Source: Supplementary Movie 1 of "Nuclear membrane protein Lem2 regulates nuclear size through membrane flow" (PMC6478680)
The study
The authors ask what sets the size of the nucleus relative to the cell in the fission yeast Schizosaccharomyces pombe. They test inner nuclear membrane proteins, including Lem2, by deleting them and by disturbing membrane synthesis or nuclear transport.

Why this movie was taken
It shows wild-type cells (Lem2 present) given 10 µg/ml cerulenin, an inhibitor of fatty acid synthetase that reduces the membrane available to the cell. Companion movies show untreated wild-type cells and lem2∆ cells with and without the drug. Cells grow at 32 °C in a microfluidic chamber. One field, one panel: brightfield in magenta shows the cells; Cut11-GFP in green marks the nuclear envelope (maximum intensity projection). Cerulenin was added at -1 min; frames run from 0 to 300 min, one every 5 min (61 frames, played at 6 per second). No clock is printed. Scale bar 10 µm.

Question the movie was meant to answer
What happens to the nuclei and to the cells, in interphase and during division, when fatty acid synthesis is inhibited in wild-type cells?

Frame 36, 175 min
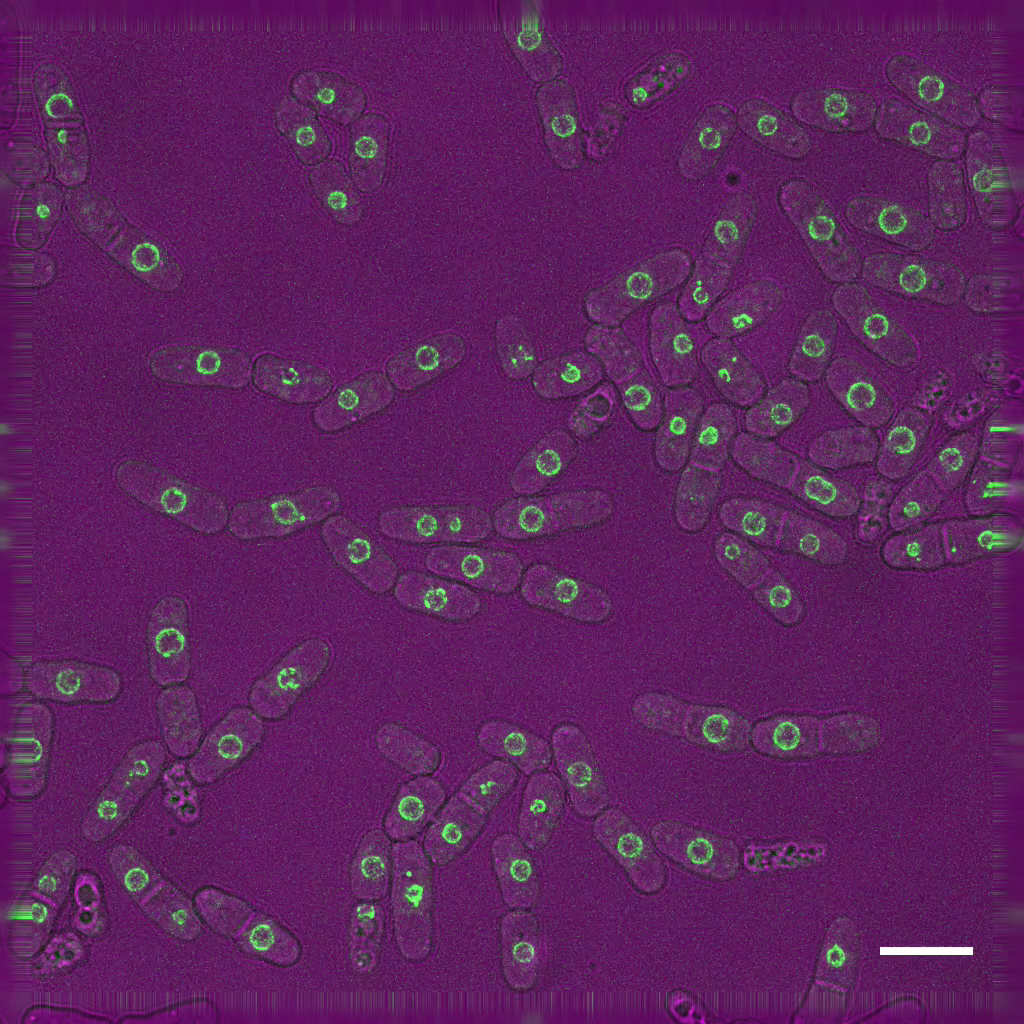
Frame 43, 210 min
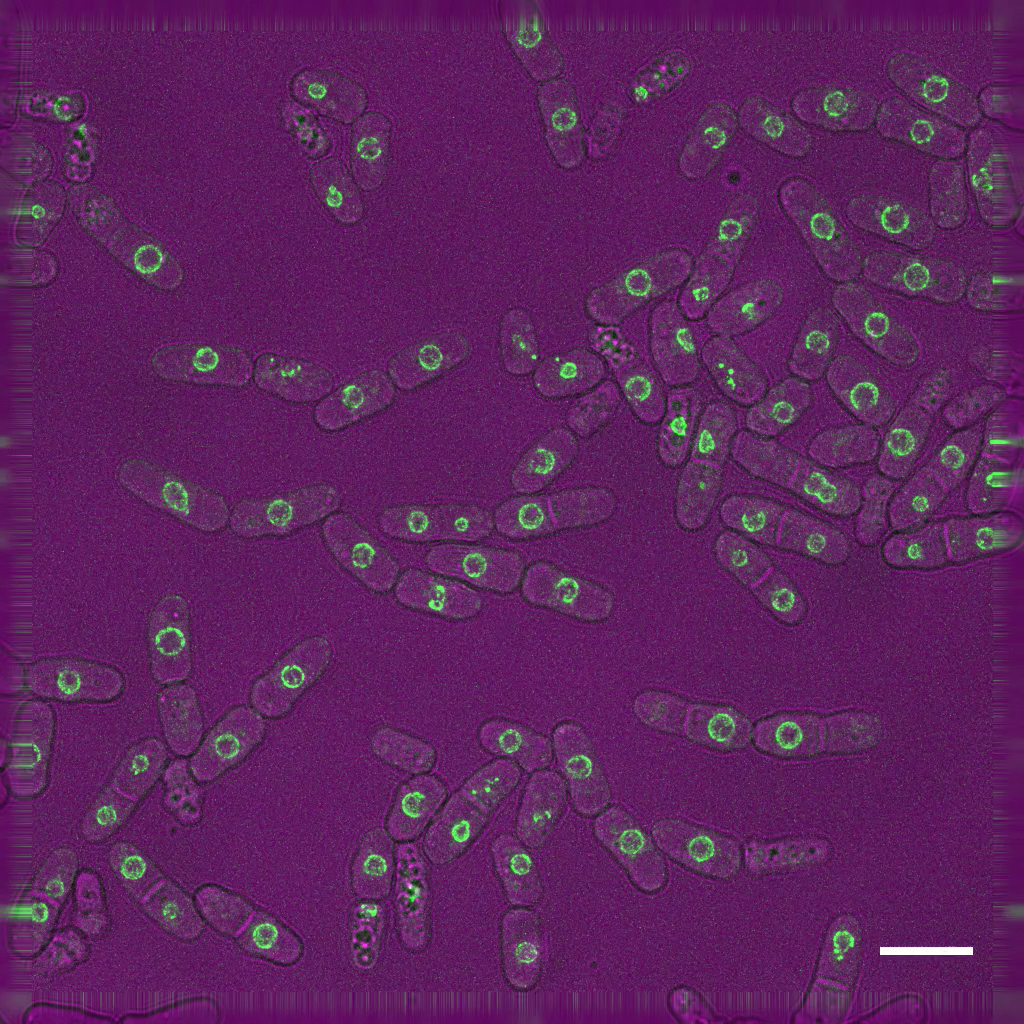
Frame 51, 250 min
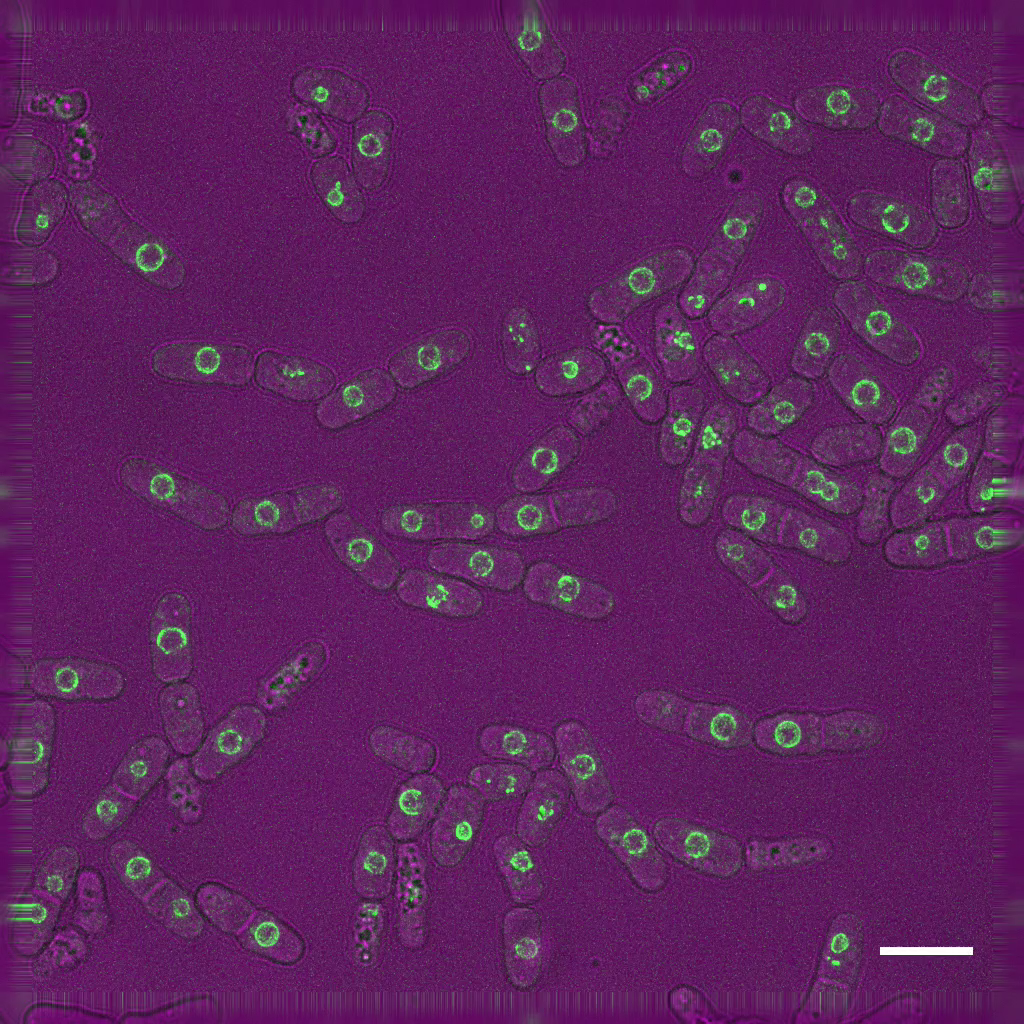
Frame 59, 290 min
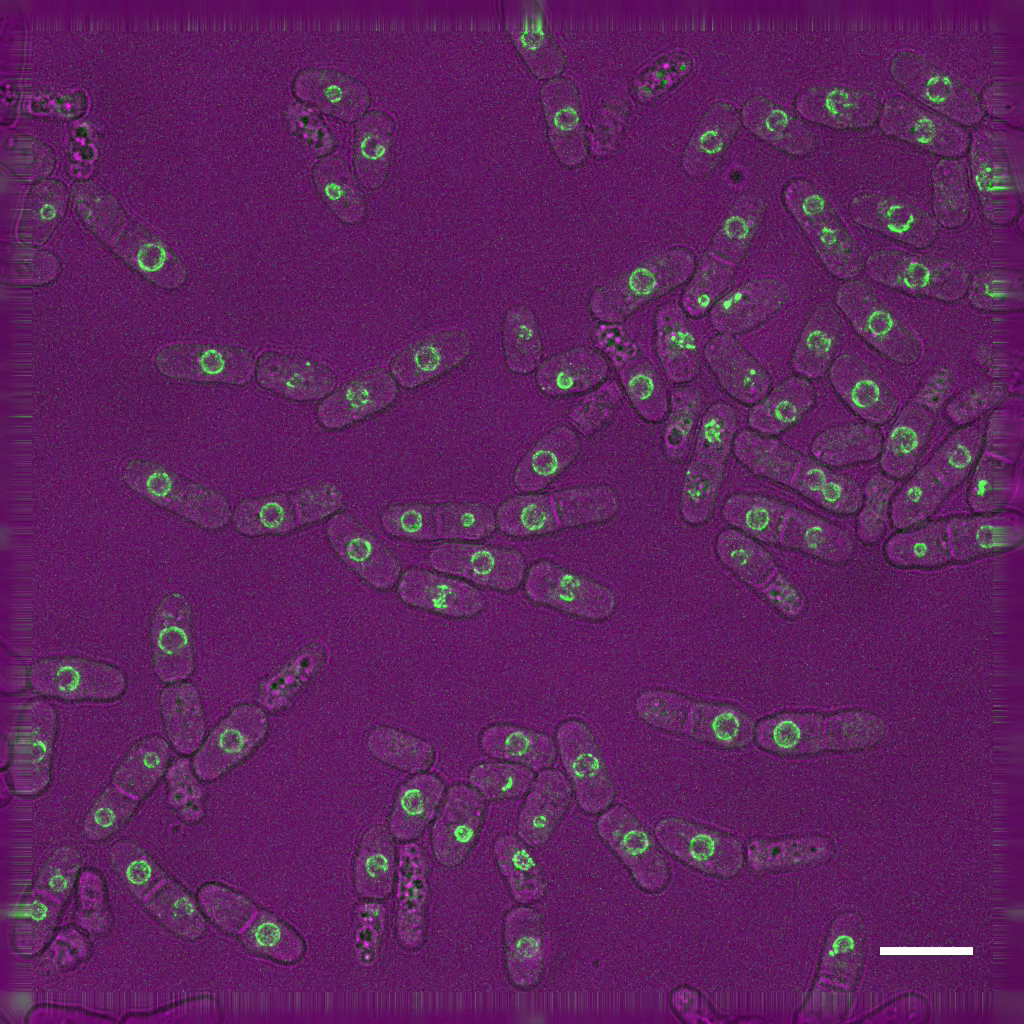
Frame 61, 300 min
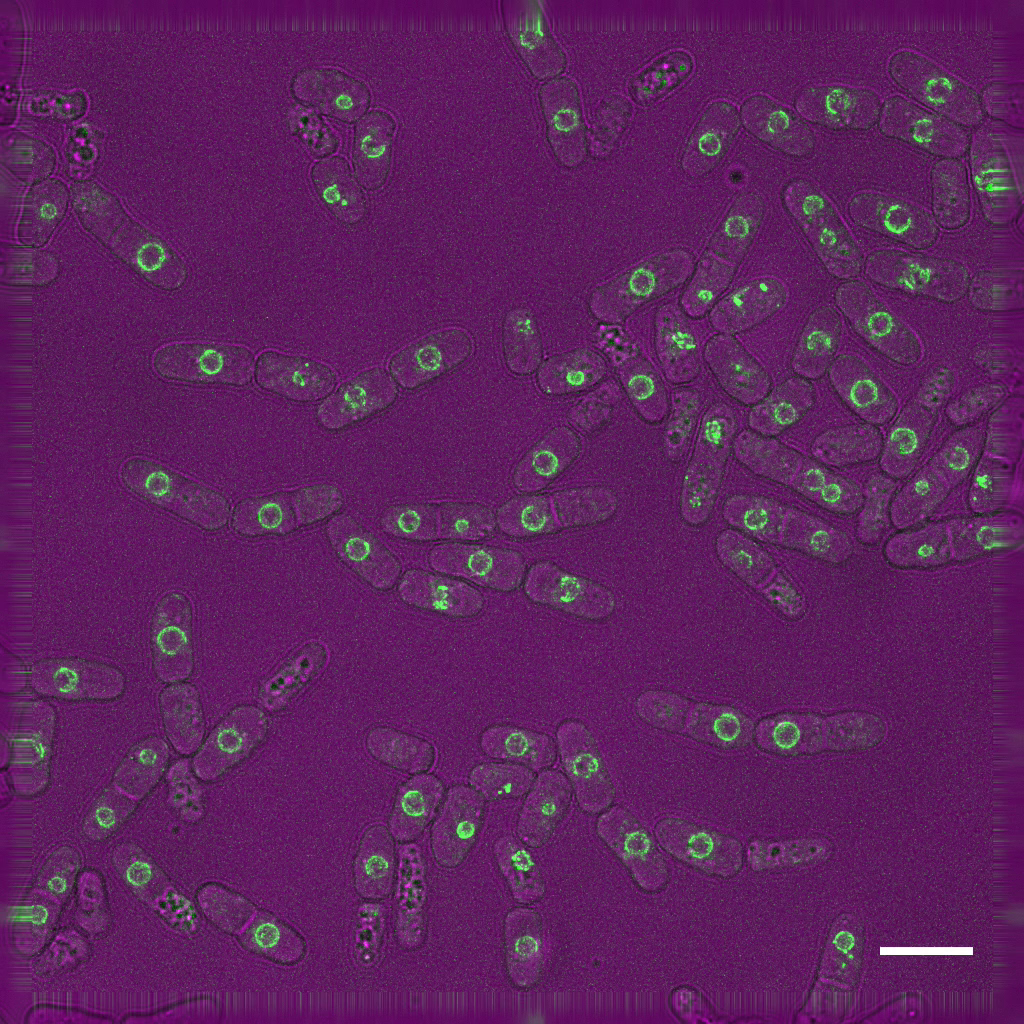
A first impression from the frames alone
Cut11 crescents and gaps appear in still-round nuclei, apparently often those that failed to divide. Seen: from about 185 min several large nuclei replace an even dotted ring with a bright arc and a dim sector, persisting to 300 min. The clearest examples trace back to nuclei that stretched and rounded back into one. Inference: pores may be cleared from one sector (by altered lipids, a tethered nucleolus or chromatin, or unresolved spindle pole body attachment), making aborted mitosis, not lipid loss alone, the trigger. The link to division history is from a few cells read by eye and needs counting.

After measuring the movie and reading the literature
Nuclear pore marker gathers on one side
In one movie of wild-type fission yeast kept for hours without fatty acid synthesis, a nuclear pore marker withdrew from one side in 12 of 45 round nuclei (0 of 79 untreated), more often in nuclei that failed to divide but not only in them; a second, shorter treated movie did not show it before it ended at 150 min.

First, what is missing. The late effect rests on one field. The only other wild type + cerulenin movie stops at 150 min and shows no rise to that point (1 of 42 tracked nuclei gapped, asymmetry unchanged). In Movie 1 over the same window 0 of 51 nuclei pass the strict cut, so the late effect is neither repeated nor refuted; Movie 1's slight early drift is not repeated.

In untreated fission yeast the Cut11-GFP ring is evenly dotted for five hours. In Movie 1, ring measurements with a sector below 45% of the ring median climb from 1% in the first two hours to 29% in the last, against at most 1% in untreated Movie 2. Averaged over time, 12 of 45 late treated nuclei carry a lasting gap and 0 of 79 late untreated ones do. In eight strong crescents the gap holds its direction and mean ring brightness does not fall. That fits redistribution, although even rings often brightened more. Untreated lem2∆ cells stay flat too. The gaps are real in this movie and begin somewhat earlier than first described.

Does failed division cause them? I followed nuclei backwards in shuffled order and classed 46 by history before looking up scores. Gaps were commoner after a stretch-and-collapse mitosis (7 of 12) than in other nuclei (4 of 34; P=0.003), and more one-sided (P=0.024). Against this, the cut-off was chosen afterwards; the rank test gives P=0.20; milder gaps are as common in both groups (7/12 and 18/34); five of six time bins show no difference; five failed nuclei miss the cut; and two of three nuclei that never divided on film develop gaps. A failed mitosis may strengthen the crescent but is neither necessary nor sufficient.

Mechanism is untested. Pores are normally sparse over the S. pombe nucleolus and near the spindle pole body (PMC8967992), and blocking fatty acid synthase hinders nucleolar separation (PMC4813296). In budding yeast, abnormal lipid saturation confines pores to an arc (PMC10495262), though beside a straight empty face. Late toxicity in this field is also possible.

The source paper reports aberrant mitoses and nuclear volume; the wild type + cerulenin images I viewed run to 150 min or are 90-min or 3-h stills, and the text searched does not mention crescents. I judge this a new case of a known kind, seen once. Next: a second field to 300 min, G2-arrested cells, z-slices with a second nucleoporin and a nucleolar marker.

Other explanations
1 and 2 are mechanisms that could lie within the best explanation; 3-6 compete with it.

1. Lipid-domain sorting (about 30%). For: ordered domains exclude NPCs and leave an 'arc' in lipid-saturated budding yeast. Against: there the empty face is straight, here nuclei stay round, and cerulenin depletes fatty acids. Untested.

2. Enlargement or exposure of the normal pore-poor region over the nucleolus or near the SPB (about 35%). For: known in S. pombe; FAS inhibition leaves nucleoli unseparated; stable gap direction. Against: no measurable gap in untreated projections. Untested: no marker.

3. Aborted mitosis as necessary trigger (about 8%). For: 7/12 against 4/34. Against: 5 of 12 failed nuclei miss the cut, and 4 gapped nuclei had no failed mitosis.

4. Late toxicity or something particular to this field (about 15%). For: many cells in the field die; Movie 5 negative to 150 min. Against: crescent cells look intact in brightfield to 300 min.

5. Contact with a vacuole or droplet (about 5%). No consistent organelle facing the gap, by eye in one brightfield plane, eight nuclei.

6. Projection, deconvolution or fitting artefact (about 5%). Untreated Movies 2 and 4 stay flat. The filter is less reliable on the dim Movie 6.

7. Cut11 leaving pores while pores stay (about 10%). One marker only.

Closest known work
PMC10495262 (opened at passages), nearest: raised lipid saturation in budding yeast separates the envelope into domains, with NPCs confined to an 'arc'. Same: pores on an arc after a lipid perturbation. Differs: other yeast, saturated-lipid overload, straight pore-free face, no division history.

PMC8967992 (opened at passages): S. pombe NPCs are reduced over the nucleolus and near the SPB; nup132∆ and nem1∆ form clusters; cerulenin in cdc25 arrest (3.5 h, 10 µM) blocks nuclear growth while NPC density is maintained. Same: organism, drug, uneven pores. Differs: the passages read give density, not one-sided exclusion, under cerulenin.

PMC4813296 (opened at passages): the FAS inhibitor Cutin-1 blocks nuclear expansion, chromosomes re-associate, nucleoli fail to separate; Cut11-GFP imaged. Differs: no later pore distribution in the passages read.

PMC12871194 (abstract only): cerulenin, envelope tension and the spindle.

Left as new: lasting one-sided Cut11 gaps in round S. pombe nuclei under cerulenin, followed with division history, in one field. None of my searches found this; paywalled work was not searchable.

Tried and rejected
Centring error (radial search, untreated controls). Saturation: none in Movie 1 rings. Noise (time-averaging, angle persistence). Nuclear size: radius against q, rho -0.06, P=0.70; at r>=10.5 px, 5 of 9 failed and 0 of 7 other nuclei lie below 0.5, one at 0.50 (too few). Earlier abort giving a stronger crescent: rho 0.42, P=0.18. Organelle facing the gap: none consistent by eye. Replication in Movie 5: negative to 150 min.

Limits: history was read by eye from shuffled strips; one failed nucleus (x150 y257, q 0.71) was recognised by position, so blinding was imperfect. Never-dividing class n=3, two near the field edge. Two-lobed nucleus #45 (failed mitosis, then cleft) was excluded before unblinding. My first draft misnamed the opened files: they are Movies 2-6, so Movie 5 had been opened and is now measured. A check ran empty; a check timed out.

